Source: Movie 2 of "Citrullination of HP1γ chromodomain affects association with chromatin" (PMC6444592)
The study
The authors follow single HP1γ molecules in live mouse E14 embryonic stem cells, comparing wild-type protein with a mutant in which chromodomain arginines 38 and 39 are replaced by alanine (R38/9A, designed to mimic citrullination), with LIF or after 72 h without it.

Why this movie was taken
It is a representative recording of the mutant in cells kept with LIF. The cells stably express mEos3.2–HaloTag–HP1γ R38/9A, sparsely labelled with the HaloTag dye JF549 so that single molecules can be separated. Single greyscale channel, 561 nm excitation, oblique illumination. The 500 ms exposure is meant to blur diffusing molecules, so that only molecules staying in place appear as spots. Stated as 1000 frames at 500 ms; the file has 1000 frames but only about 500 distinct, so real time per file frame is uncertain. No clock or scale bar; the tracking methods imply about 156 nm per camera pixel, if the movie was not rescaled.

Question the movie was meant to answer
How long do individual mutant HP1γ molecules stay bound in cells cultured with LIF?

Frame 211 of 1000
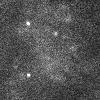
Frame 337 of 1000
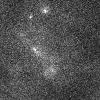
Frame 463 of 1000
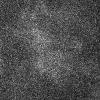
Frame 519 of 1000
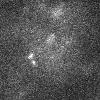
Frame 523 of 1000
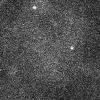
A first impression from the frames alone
One right-hand place is marked again and again over hundreds of frames. In the contact sheets, a spot lies at nearly the same right-hand place at 172, 211, 257, 371, 514, 523 and 542, with none distinct there in many frames between. It is sometimes compact and bright (172, 514, 523), sometimes faint (211, 257, 542). Less closely matched signals lie nearby at 675 and 713. The notes treated these as unrelated captures, or followed only the 523-544 episode. Seven marks at one place over roughly 185-370 s seem more than scattered binding would give, and bleaching of one blinking dye makes a single molecule less likely over that span. Inference: a favourable chromatin locus that barely moves may recapture mutant HP1γ, so the R38/9A protein may still discriminate between sites. Positions were compared by eye.

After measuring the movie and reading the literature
Mutant HP1γ spots recur in one nuclear patch
In one stem-cell nucleus, bright spots of a mutant chromatin-binding protein appeared 22 separate times in one patch about half a micrometre wide, more than its dim background predicts, but one colour of dye cannot show whether these were many molecules or one molecule seen repeatedly.

What cannot be tested comes first. One dye colour cannot tell many visitors from one molecule seen repeatedly, no fixed-cell control exists, and nothing labels chromatin. The observation stands in one patch of one nucleus; its cause does not.

HP1γ holds chromatin through its chromodomain, which R38/9A weakens. Fitting spots in all distinct frames confirms all seven of the reader's marks, three of them faint. The same place holds 22 of 469 compact episodes. A comparable circle is the densest in the field, with 23 where haze predicts about two; simulated fields did not exceed 19. Chosen from the first half alone, it collects eight further episodes against one to three expected.

Several molecules visiting a favoured patch is the leading reading, at about one half. Stays are brief, and between them the core is as dark as after the site falls silent. In 6 of 8 closely spaced pairs the next spot moved farther than long-lived spots usually do. A fixed blinking dye would not do that.

The evidence against is real. Merging episodes across 20 file frames halves the count, and across 40 removes significance for all but the brightest spots. Held-out recurrence then holds only for bright spots at 20 frames, and not at 40. With a looser merge, all spots together do not beat a null built from blurred signals, and another place is densest. No episode starts after frame 753, although 94 of 447 elsewhere do; a constant rate would give this silence with probability 0.0007. Bleaching of one molecule, or movement of the patch, would explain it. A mobile, mostly dark single molecule is therefore kept at 28%, and focus or geometry at 17%.

Other movies give limited support. All three exceed the haze null, but only two, both wild-type, beat the local-density null after merging, none beats the blurred-signal null, and only one shows held-out recurrence. So the patch is neither shown to be mutant-specific nor shown to be general. That R38/9A still discriminates between sites is untested; its chromoshadow domain could bring it there with normal partners.

The paper pools mobility and residence time and maps no positions; Figs 4-7 were viewed. The nearest known work is clustered stable Sox2 binding in mouse ES cells; SRF shows repeated detections in one area. What is left as new is one example with HP1γ R38/9A. Two HaloTag dyes, fixed cells and an H3K9me3 marker would decide it.

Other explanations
1. One molecule, or very few, lost and refound by blinking, focus or local movement: 28%. For: excess same-place revisits at 10-80 file-frame lags in this movie; gap merging removes much of the excess; 0 of 22 episodes after 753, as bleaching would give; other spots were linked for up to 139 frames. Against: position changes in 6 of 8 closely spaced pairs; no blurred signal between episodes; interval CV 0.92. A mobile molecule with long dark periods survives.
2. Focus, illumination or nuclear geometry: 17%. For: marginal position; the all-spot 4-px test does not beat blurred signals (p=0.57). Against: 3-px sharpness, nulls from smoothed spot density, held-out recurrence against blurred signals before merging (8 against 2.7).
3. Chance after picking by eye: 3%. Field-wide maxima and held-out frames argue against it.
4. Stuck dye or debris: 2%. Nothing lit persists and positions vary.
The silence after 753 could also be movement of the patch: weak detections lie about 3 px left.

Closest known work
NEAREST: PMC4381973 (opened): HaloTag-Sox2 with JF549 in mouse ES cells at 2 Hz; stable binding sites cluster, tested by pair correlation with blinking considered. Same cell type and method; different protein and thousands of 3D sites.
PMC9090491 (opened): SRF in neurons; a kymograph of three molecules detected at an identical area, and clusters of 5-30 µm2. Same kind of recurrence; different protein and scale.
PMC11472046 (opened): single-molecule fission-yeast HP1 with Ripley clustering; the Chp2 chromodomain mutant loses much of its slow state. Same family; no recurrence at one patch in the passages read.
PMC5056789 (opened): HaloTag-Cbx7 in mouse ES cells; no revisit map in the passages read.
PMC7873255 and PMC7163299: listings only.
LEFT AS NEW: one patch of HP1γ R38/9A recurrence in one nucleus, mechanism untested.

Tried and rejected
Repeated frames and drift: not the cause. Temporal order of positions as a sign of a moving locus: none (von Neumann p=0.36). Brightness cannot separate one molecule from several. Chaining across 40-60 file frames is over-strict, because mean spacing is about 35 and it fuses true visits, but its adverse result is reported. Mutant-specific effect: not supported, since excess over haze appears in 3 of 3 other movies. General persistence of preferred sites: rejected, since held-out recurrence after merging appears in only 1 of 3 others. Searches for HP1γ revisit maps: none found.

